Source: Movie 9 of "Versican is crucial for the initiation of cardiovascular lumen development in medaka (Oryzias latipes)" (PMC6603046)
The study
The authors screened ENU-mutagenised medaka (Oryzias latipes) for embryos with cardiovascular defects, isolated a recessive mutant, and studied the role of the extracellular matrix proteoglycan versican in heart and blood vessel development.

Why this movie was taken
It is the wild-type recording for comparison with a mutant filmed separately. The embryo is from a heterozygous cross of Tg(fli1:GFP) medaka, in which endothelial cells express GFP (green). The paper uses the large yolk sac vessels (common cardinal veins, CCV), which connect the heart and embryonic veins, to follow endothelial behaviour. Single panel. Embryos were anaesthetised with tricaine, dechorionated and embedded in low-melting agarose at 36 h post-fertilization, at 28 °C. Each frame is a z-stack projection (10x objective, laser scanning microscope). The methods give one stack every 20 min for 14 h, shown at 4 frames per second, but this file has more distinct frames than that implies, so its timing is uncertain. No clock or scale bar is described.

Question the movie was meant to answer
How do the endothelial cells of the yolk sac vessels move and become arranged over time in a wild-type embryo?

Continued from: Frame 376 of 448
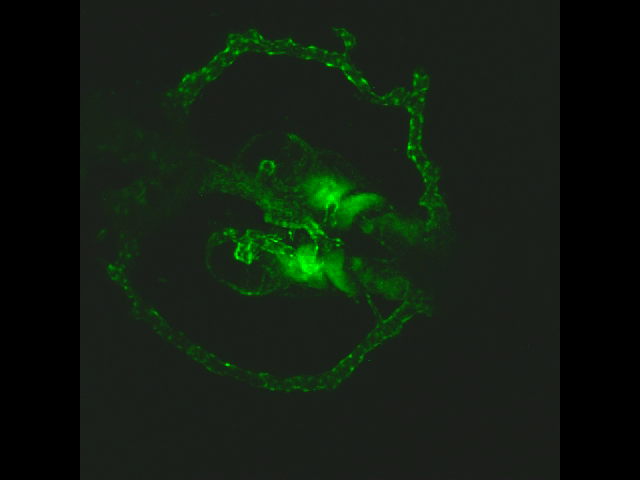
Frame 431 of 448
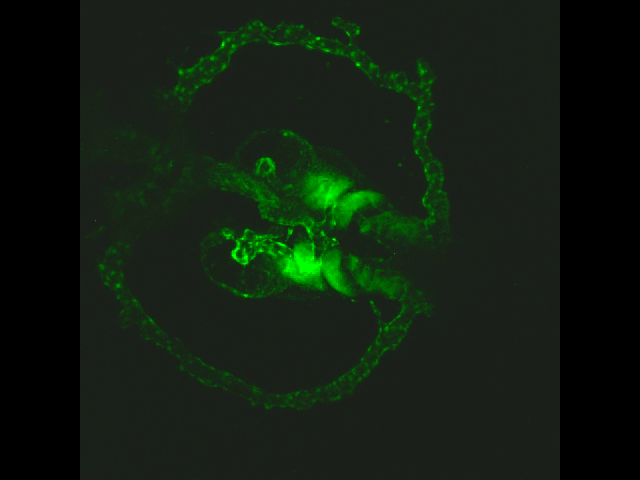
The endothelial cells of both CCVs are now refining and widening existing tubes. In the once-lagging vein, the narrow, kinked stretches beside the two remaining branches widen and straighten, leaving spaced bright cell bodies along two edges around a dim centre. The middle branch persists as a small loop on a thin stalk and the trunk-side one as a short spur. The opposite vein widens and dims, as expected if its cells flatten over a larger wall. Rising internal pressure could contribute, but no flow is visible.

The Y-shaped sprout stays joined to that vein, but its embryo end fades, through retraction or a depth change.

The midline tract's wall keeps bright steps at first, then becomes less regular. The step spacing differs between stacks, which fits a moving wall better than fixed cell bodies, but contraction remains unproven. The tract now shows a brighter inflow limb meeting a wider, dimmer segment at a bend, probably the future atrium and ventricle. The strands at its narrow end separate more clearly toward both sides of the head, supporting an outflow near the first arch arteries. Vessels around one eye thicken into a denser plexus. The CCVs' connections to the heart remain faint.

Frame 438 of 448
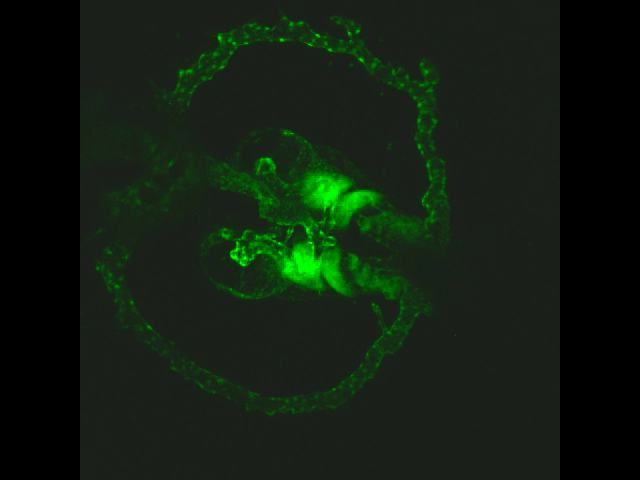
The endothelial cells are making small adjustments to veins that are already tube-like, while vessels around the eyes and midline become better connected. In the once-lagging CCV, the kinked head-end stretch rounds out into a broader arc. The wall moves closer to the looped middle branch, shortening its stalk, which may mean the branch is being absorbed like earlier projections. The trunk-side stretch is still uneven, wide between narrow necks, so calibre is not yet settled. The opposite vein keeps its two-edged form.

The Y-shaped sprout keeps its base on that vein but ends blindly toward the embryo, so it has not become a tributary and may be regressing.

A thin curved strand between one lens ring and the tissue behind the eye becomes clearer, and the other eye's plexus resolves into a smoother two-edged vessel, probably by cells aligning into tubes. A ragged midline cluster becomes a small ring. Neither flow nor firm CCV–heart connections are visible.

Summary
Endothelial cells, marked by fli1:GFP, build the two common cardinal veins on the yolk by moving, joining and lining up around a probable lumen. The file holds 30 stacks, each shown for 15 frames. At one stack per 20 min this would be about 9.7 h, less than the stated 14 h, so I give frames. At frame 1 the cells form bands near the trunk but a loose scatter toward the head. Through frames 48–102 the scatter becomes rows and meshes, with several reversals. By frame 192 both veins are narrower tracts, and their inner borders converge on a midline sheet behind which a tube-like tract, probably endocardium, takes shape. Around frame 256 one vein carries multicellular outer branches while the head ends thin into a faint funnel toward the tract's flared inflow. From 316 to 438 both veins become two-edged, tube-like vessels with spaced bright cell bodies, and many outer projections are lost. Over the movie, each arc's distance from the head roughly doubles while the eyes barely shift sideways, so the cells spread across the yolk, by migration, stretching or both. Meanwhile the eye vessels form loops. In other vessels, versican-containing matrix can affect adhesion and migration, but it is not visible here. Flow is never seen, and the vein–heart route can be traced only as thin borders and a dim sheet.

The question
The movie answers the question partly. It clearly shows the change in arrangement: scattered cells with trunk-side bands (frame 1), partial rows and meshes (48, 102), narrow tracts (192), and two-edged arcs over the yolk (376–438). Tube-like order appears first near the trunk and later toward the head. Remodelling is not steady, since rows, bridges and branches form and disappear, although a few apparent rearrangements are movement during one stack. How individual cells move is less clear: cells change position in jumps between stacks, so tracks, speeds and divisions cannot be read reliably. Projections also cannot prove lumens. In the mutant recording the arcs also spread outward, but one lies in separated pieces by the end, so the smooth, two-edged arc is the useful wild-type reference. One embryo of each kind cannot show what versican does.

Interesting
1. Endothelial cells send outer projections, of which small ones mostly merge into the vein wall. Of three large ones on one vein, the one nearest the head lasts from about frame 31 to 346 before merging, while two shorten but remain at frame 438. They may probe or anchor to the yolk surface, or be pruned branches. I am confident that some are temporary, but unsure of their role. Faster imaging with a membrane or actin reporter, plus laser cutting, could test this.

2. The two veins develop out of step, with different shapes and numbers of branches. This could be real left–right asymmetry, ordinary variation or tilted mounting; confidence is low. Imaging many embryos in matched orientations and scoring each side would distinguish these.

3. Paired diffuse patches behind the eyes brighten about threefold on one side and eightfold on the other, mostly after frame 192, and become separate blocks by frame 438. They are probably pharyngeal arch mesenchyme, since fli1a also marks cranial neural crest-derived arch cells in zebrafish (PMC9590009). I am confident in the brightening and moderately confident in the identity. Co-labelling with a neural crest marker such as sox10 and an endothelial marker such as cdh5 would test it.

